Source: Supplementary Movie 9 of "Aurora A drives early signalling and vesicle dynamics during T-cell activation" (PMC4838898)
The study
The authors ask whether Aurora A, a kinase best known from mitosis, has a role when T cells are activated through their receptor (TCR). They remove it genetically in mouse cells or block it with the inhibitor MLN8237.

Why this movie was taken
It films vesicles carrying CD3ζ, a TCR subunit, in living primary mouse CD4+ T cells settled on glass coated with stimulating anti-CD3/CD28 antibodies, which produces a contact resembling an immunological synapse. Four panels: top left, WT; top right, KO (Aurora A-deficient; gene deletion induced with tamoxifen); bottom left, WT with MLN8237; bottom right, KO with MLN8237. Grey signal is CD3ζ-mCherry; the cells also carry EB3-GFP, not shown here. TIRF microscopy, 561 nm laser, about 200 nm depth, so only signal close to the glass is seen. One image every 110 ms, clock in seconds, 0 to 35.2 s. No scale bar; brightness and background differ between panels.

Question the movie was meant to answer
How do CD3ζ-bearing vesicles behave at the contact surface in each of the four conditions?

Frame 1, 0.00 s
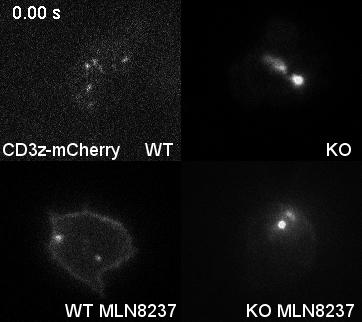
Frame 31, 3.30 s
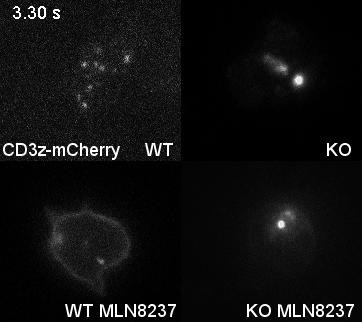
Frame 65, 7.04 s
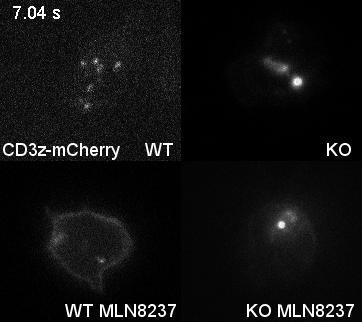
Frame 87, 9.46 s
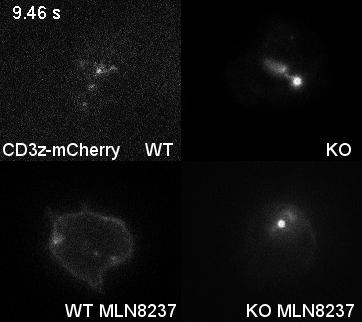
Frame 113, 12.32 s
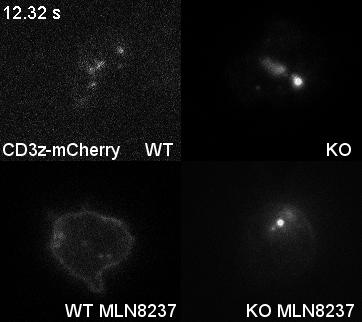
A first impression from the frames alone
A distal WT vesicle site empties for many seconds and is then occupied again at nearly the same place. Seen: a CD3ζ punctum sits beyond the lower vesicle from about 3 to 9 s, fades, and the site looks mostly empty through the middle of the movie. A punctum is back at about 27–28 s, within roughly a punctum width of the earlier position, and then dims. The notes treated this as a new brief visit and did not link it to the earlier vesicle. Inference: the contact may have a persistent capture site (membrane tether, microtubule tip or actin-anchored docking complex) that outlasts each visit. One vesicle bobbing vertically in place would look the same.

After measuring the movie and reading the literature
Vesicle fades, then reappears near the same place
At one edge of one T cell's contact with the glass, a spot carrying receptor material dims, is undetectable for about six seconds and lights up again about a quarter of a micrometre away, but one wandering vesicle and two vesicles visiting the same place cannot be told apart.

Identity comes first: no measurement here can say whether the vesicle that returns is the one that left. There is no axial information, no simultaneous microtubule image and no docking marker. What follows concerns one event in one WT cell, with place re-use counted in three cells.

The event is real. At the far edge of the vesicle field a punctum is bright from about 3 to 9.4 s, fades within one or two seconds, and is bright again at about 27-28.6 s. It is not splicing, noise or bleaching. The description needs changing. Two puncta were present early. After the fade a dim punctum remains until 17.5 s, slightly displaced, and a faint one is back by 23 s, so the undetected interval is about six seconds. The returning punctum is 2.2-3 px from the bright position, many times the fit error, though within one punctum width. As a fixed point the site fails the reader's own test; as a small region it survives, since drift is not rigid.

The simplest account is one wandering vesicle leaving and re-entering the thin lit layer. Positions on the two sides of the gap are about 2 px apart, less than the earlier wandering. Averaged light does not spread sideways as it fades; a slow spread would have been visible, a very fast one might not, and two single frames near the first fade are high.

Is there a lasting place? My first analysis said no, and it was wrong: its null kept the preferred places. Asking instead whether vesicles return to places vacant for at least five seconds more than to points 0.5-0.8 um away, I find 4 of 13 starts in WT (13% expected), 24 of 140 in a Jurkat control (12.8% expected) and 7 of 27 in an inhibited Jurkat cell (16.6% expected). The effect is modest, WT numbers are tiny, and a stricter WT pairing of ends and starts found 1 of 26 against 1.6. It is seen with and without inhibitor, one cell each, so it is not tied to Aurora A here. Confinement to microtubule tracks, repeated re-entry of one vesicle, or a capture site would all produce it. Capture is untested.

The paper states that vesicles enter and leave the TIRF plane, and Fig. 4e contains this cell flipped, with the site as an isolated patch. Its EB3 image has a spot nearby, but EB3 spots are dense and unsynchronised. VAMP7 vesicles dwelling at microclusters are already published. I conclude: a real, ordinary event; a persistent capture site neither shown nor excluded.

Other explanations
A. Two vesicles reach the same small region by chance or along the same track or narrow cell edge: about 25%. FOR: two puncta at the start; a random point in the distal footprint has about a 12% chance of lying within 3.2 px of an earlier loss; modest place re-use in 3 of 3 cells. AGAINST: near-continuous position. B. Persistent capture site serving successive vesicles: about 12%. FOR: after 5 s of vacancy, returns exceed points displaced 0.5-0.8 um: WT 4 of 13 (31% vs 13%, p 0.025), Jurkat control 24 of 140, inhibited 7 of 27; the single EB3 image of Fig. 4e has a spot near the flipped site position. AGAINST: the punctum wanders by 5-8 px; WT track ends to starts at 5-20 s within 0.3 um give only 1 of 26 against 1.6 (p 0.8), though that test has no power at 5-10% injected re-use; EB3 spots are dense and the timing unknown. Confinement to microtubule tracks or one vesicle re-entering gives the same excess. C. Cell edge lifting and returning: about 2%; the haze falls smoothly from 30 to 21 and does not recover with the punctum. D. Noise or splice: below 1%.

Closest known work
Nearest: PMC5964120 (opened, passages): TIRF-SIM of Jurkat cells on stimulating glass; VAMP7 vesicles move on microtubules between signalling microclusters and dwell longer there; its discussion asks whether microclusters are docking 'hotspots'. Same: vesicles lingering at preferred places in a T-cell contact. Differs: other cargo, with a microcluster marker. PMC4838898 (source, opened): same movie; vesicles enter and leave the TIRF plane; no place-by-place analysis. PMC5399970 (opened, passages): review of cortical complexes that anchor microtubule ends and guide exocytosis; other cell types. PMC5913236 (opened, passages): TCR-zeta vesicle tracks and immobile vesicles in Jurkat cells; no re-use in the passages read. PMC7916135, PMC6599081 (not opened). Left as new: only a count of place re-use for CD3-zeta vesicles, in one cell per condition and with no cause shown.

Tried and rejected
WITHDRAWN: my first report said long-delay returns show no excess. That rested on permuting start places among start times, a null that keeps every preferred place and so cannot reject lasting sites. Results under it: WT 4 observed vs 7.4; Jurkat control 19 of 278 vs 21.1, inhibited 11 of 127 vs 23.6 at 5-20 s within 0.2 um. With starts displaced 0.8-1.5 um the Jurkat counts are in excess (35 of 278 vs 14.2; 24 of 127 vs 10.0, 0.3 um), WT is not (1 of 26 vs 1.6). Displacement can carry starts off tracks or vesicle-rich zones, which inflates the excess; at 0.5-0.8 um it is 1.3-2.4 fold for the 0.3 um vacancy rule. The uniform-footprint test in WT gave 4 vs 1.9, p 0.1. Also withdrawn: the 1.3 px join across the gap; the 23.3 s fit had its width at the lower bound. Returns within 1-5 s are in large excess in both Jurkat cells (37 of 278 vs 6.6; 43 of 127 vs 4.4) and WT (4 of 26 vs 0.9), but tracking gaps and, in the rendered Jurkat movies, sphere occlusion would also do this. WT+MLN8237 left spot dims from SNR about 600 to 120 and returns to about 470 near 10 s, shifting several px: one cell, and a mobile spot. KO panels were not tested. The 'left' reference fit hopped to other vesicles and was not used.

